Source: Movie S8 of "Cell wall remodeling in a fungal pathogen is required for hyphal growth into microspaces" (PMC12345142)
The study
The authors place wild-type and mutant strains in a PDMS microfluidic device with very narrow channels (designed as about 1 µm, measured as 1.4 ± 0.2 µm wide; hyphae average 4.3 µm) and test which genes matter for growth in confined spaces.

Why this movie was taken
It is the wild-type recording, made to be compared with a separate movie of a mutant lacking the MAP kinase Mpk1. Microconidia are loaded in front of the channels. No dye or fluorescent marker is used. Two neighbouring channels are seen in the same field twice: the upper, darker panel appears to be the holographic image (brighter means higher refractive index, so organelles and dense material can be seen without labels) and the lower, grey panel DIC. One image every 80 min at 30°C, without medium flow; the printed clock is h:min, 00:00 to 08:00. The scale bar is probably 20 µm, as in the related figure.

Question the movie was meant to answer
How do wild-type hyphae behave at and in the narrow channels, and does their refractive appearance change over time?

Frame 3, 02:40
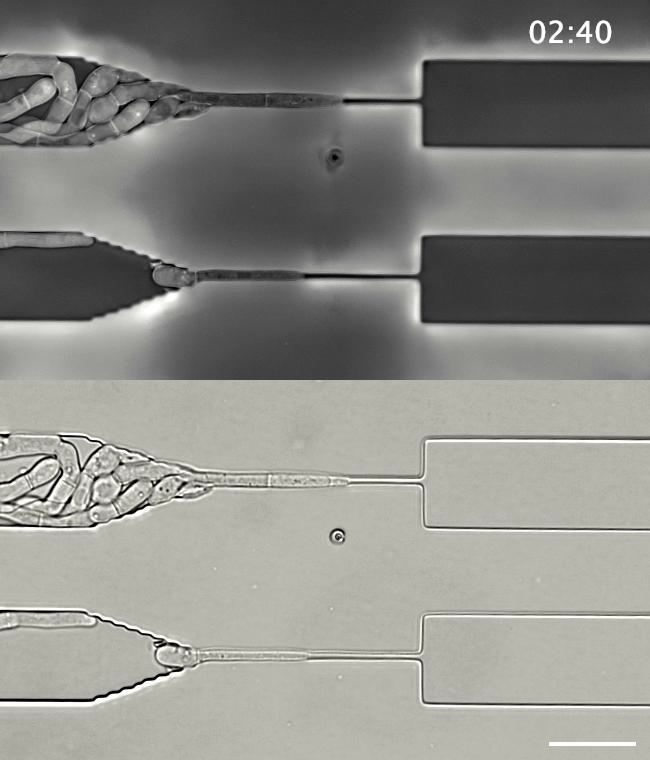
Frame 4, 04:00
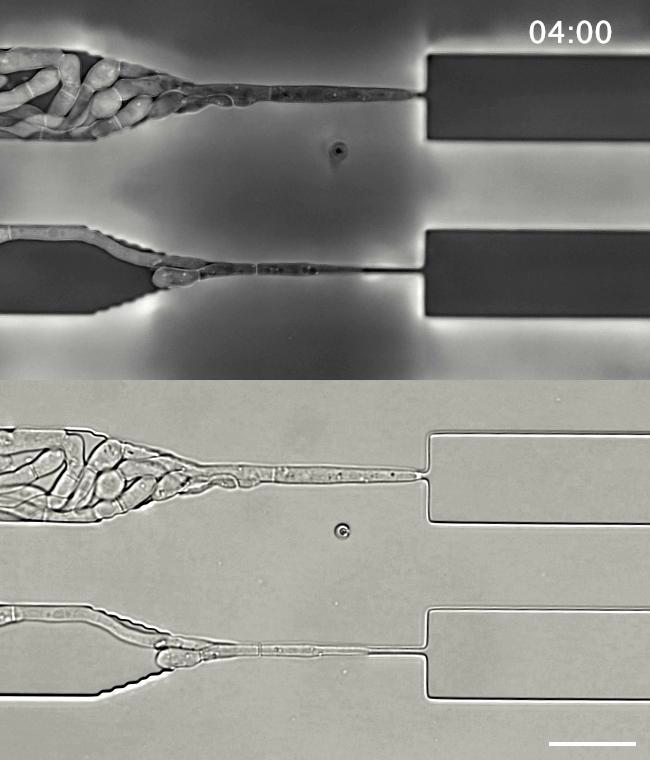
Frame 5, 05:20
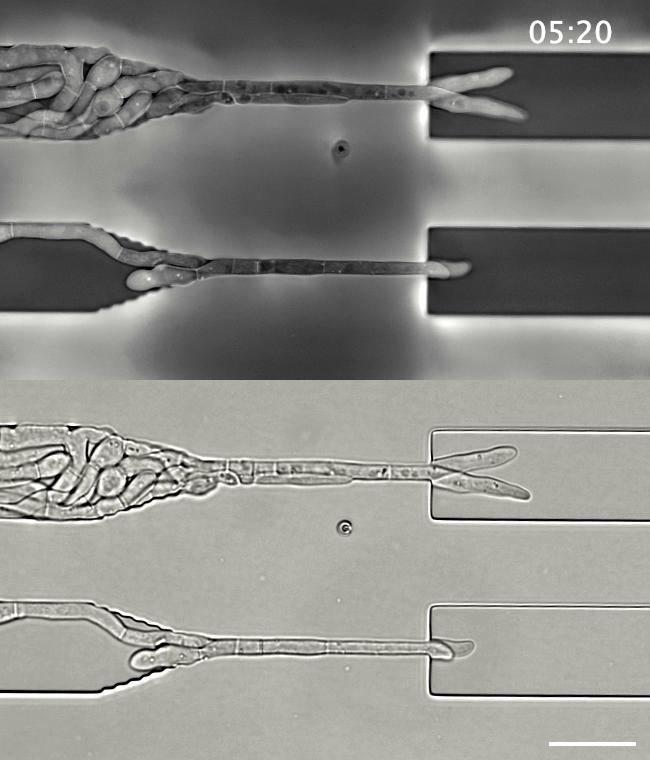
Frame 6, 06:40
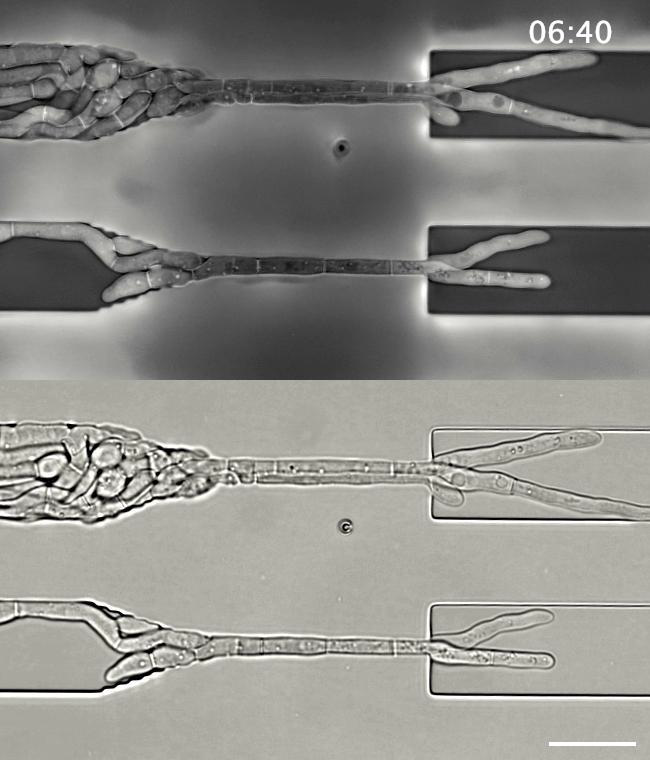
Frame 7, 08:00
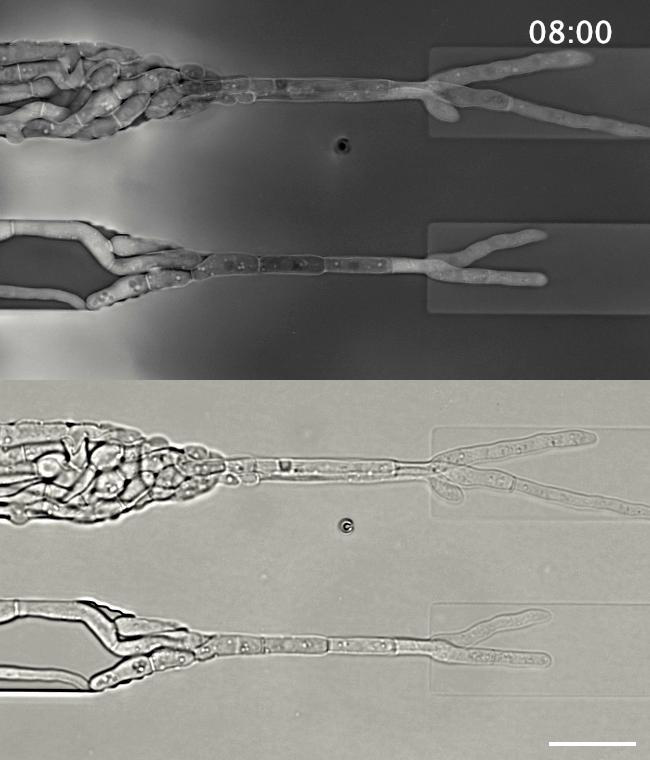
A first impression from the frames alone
One wild-type compartment turns optically dense up to a septum, without visible thinning. At 06:40 the stretch just ahead of this septum is about as dark as the stretch behind it. At 08:00 it is clearly brighter, with a sharp step at the septum, continuous brightness across the exit, and width still about 3.3 µm. The density boundary therefore lies at a cell structure, not at the PDMS edge that confused earlier comparisons. Refractive index reports dry mass and solutes, so the compartment probably lost water or gained solute while exchange through the septal pore was restricted. Steady width is odd for simple shrinkage, unless height fell or solute was loaded. If this also happens in wild type, a bright channel compartment is not specific to the mpk1 mutant.

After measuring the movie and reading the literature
Fluid beyond the channel changed when the cell brightened
In one normal fungal filament the cell at the channel exit became optically dense up to a cross-wall, and in the same 80-minute interval the fluid beyond the exit also changed and all four visible tips there stopped growing; in the mutant movie that fluid was dense throughout, so the published comparison mixes a strain difference with a fluid difference, although what makes the cell dense was not tested.

Cause is untested: there is no osmolarity, calibrated index or septal-exchange measurement, and no repeat with matched fluid. The observation rests on one clear wild-type compartment and one time interval.

The step is real. At 08:00 the lower hypha is divided by its last septum into a dim and a bright part: 28 and 92 grey levels above a flat PDMS background. Holographic width stays at 14 px, about 3.2 µm. At 06:40 the two parts are equal relative to PDMS (-33, -31.5), beside a steep halo. Because the halo collapsed, the absolute rise cannot be read as index.

That collapse matters. Between 06:40 and 08:00 DIC contrast of the outlet walls falls from 157 to 27, while inlet walls in the same field stay at 252. The outlet fluid came to match PDMS optically. Over the same interval 4 of 4 tips still visible in the outlets stopped (two measured; two by eye), and dark spots vanished from the compartment. The exit cell, which reaches into that fluid, may have lost water or gained solute while the septum protected its neighbour. The first reader's septum idea is reasonable, but a change in the fluid outside was missed.

In the mutant Movie S9 the outlet is brighter than PDMS in 10 of 10 frames, with DIC fringe order opposite to the inlet. One channel without a hypha shows a nearly linear gradient toward the outlet that shifts when the outlet dims. Bright compartments lie on the outlet side of a septum in 2 of 2 hyphae.

Several results go against a simple outlet effect. The upper mutant hypha was dim and growing at 02:40, when the outlet was brighter (151) than at 05:20 (116), when the step appeared. Its compartment kept brightening after the outlet plateaued. The later correlation is not significant (rho 0.78, p 0.066, n 6). In bright-field Movie S4 growth continues in an outlet with faint walls. An intrinsic change with septum closure therefore remains a serious rival.

The paper reports no detectable change in wild type. Fig 3A prints the bright wild-type compartment, and Fig 3B's wild-type boxes lie farther back. PDMS-related osmolality rise and septal isolation are known. What remains new is narrow: a bright exit compartment is not exclusive to mpk1Δ in these recordings, and the two recordings had optically different outlet fluids. A decisive test is both strains with matched, flowing medium on both sides and index measured in an empty channel.

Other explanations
1. Intrinsic compartment change (tip arrest, new septum or confinement), independent of outlet fluid. About 0.25. For: the S9 step appears with a new septum and arrest, the hypha tolerated a denser outlet earlier, and brightening outlasts the outlet plateau. Septal plugging isolates compartments in Aspergillus. Against: simultaneous outlet change and arrest of 4 of 4 visible tips in wild type.

2. Reconstruction artefact only. About 0.1. The bright halo at the exit at 06:40 can hide a step and exaggerate the change in absolute grey. It cannot make a sharp step at a septum on flat PDMS at 08:00, nor the texture loss. A step already present but hidden at 06:40 is not fully excluded.

3. Refilling with dense cytoplasm as vacuoles disappear. Not exclusive; could be the route in the favoured reading or in rival 1. For: spots lost and texture SD 14.0 to 5.5 at constant width. Untested.

4. Focus or display change. Below 0.05: inlet walls in the same frame keep 252, and fringe order reverses between the two sides of single S9 frames.

5. Other sources of outlet index: residual concentrated fluid, exchange with a reservoir, or secreted material. Cannot be separated from evaporation.

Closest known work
Nearest opened paper: PMC12345142 (source; passages, Fig 3, supplement text). Same hyphae and the mpk1Δ bright compartment; it assigns this to the mutant under confinement and reports no change in wild type. Left as new: one wild-type compartment with the same kind of step, and the different outlet fluid in the two recordings.

- PMC6011063 (opened, passages). Osmolality rises above 600 mOsm/kg over days 4-7 in regular PDMS microwells; it cites Heo et al. 2007 (not opened) on evaporation in PDMS devices. Same principle; no fungi, no index, slower.
- PMC5519613 (opened, passages). Woronin bodies plug Aspergillus septa and maintain differences between compartments. No index or osmotic step.
- PMC10023807 (opened, passages). Septal pore plugging after wounding and other stress. No index.
- PMC8092280 (opened, passages). Same 1 µm channel approach; 0.6 M KCl raises N. crassa passage, F. oxysporum colonies not sensitive to it. That insensitivity counts mildly against arrest by moderate osmolarity. No outlet concentration found.
- PMC7481688 (opening only, from search). Single-hypha microfluidics with control of water and nutrients.

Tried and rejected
- Direct 06:40 versus 08:00 grey comparison: rejected, PDMS beside the compartment fell from 132 to 57.
- DIC width at 08:00: fringe pattern changed, unusable.
- S9 wall and empty-channel traces in checks, and the empty-channel trace in a check, used wrong rows; replaced by a check (walls) and a check (channel).
- S9 "upper distal" values before 04:00 sampled mainly channel fluid ahead of the tip, so the series is used from 04:00 only.
- S9 "lower distal" in a check, with its rho 0.83 to outlet, sampled channel fluid and is not cell data; a check lower-compartment values and automatic tip tracking failed. The lower compartment is reported by eye.
- Upper S9 tip read by eye: advances until about 05:20, then stops.
- Compartment versus outlet, 05:20-12:00: rho 0.78, p 0.066, n 6, not significant.
- S1 and S4 outlet-wall contrast fluctuates, including fading with growth continuing; focus varies, no conclusion.
- Wild-type DIC fringe order shows no clear inversion at 08:00, so "matched to PDMS", not "above PDMS", is claimed there.

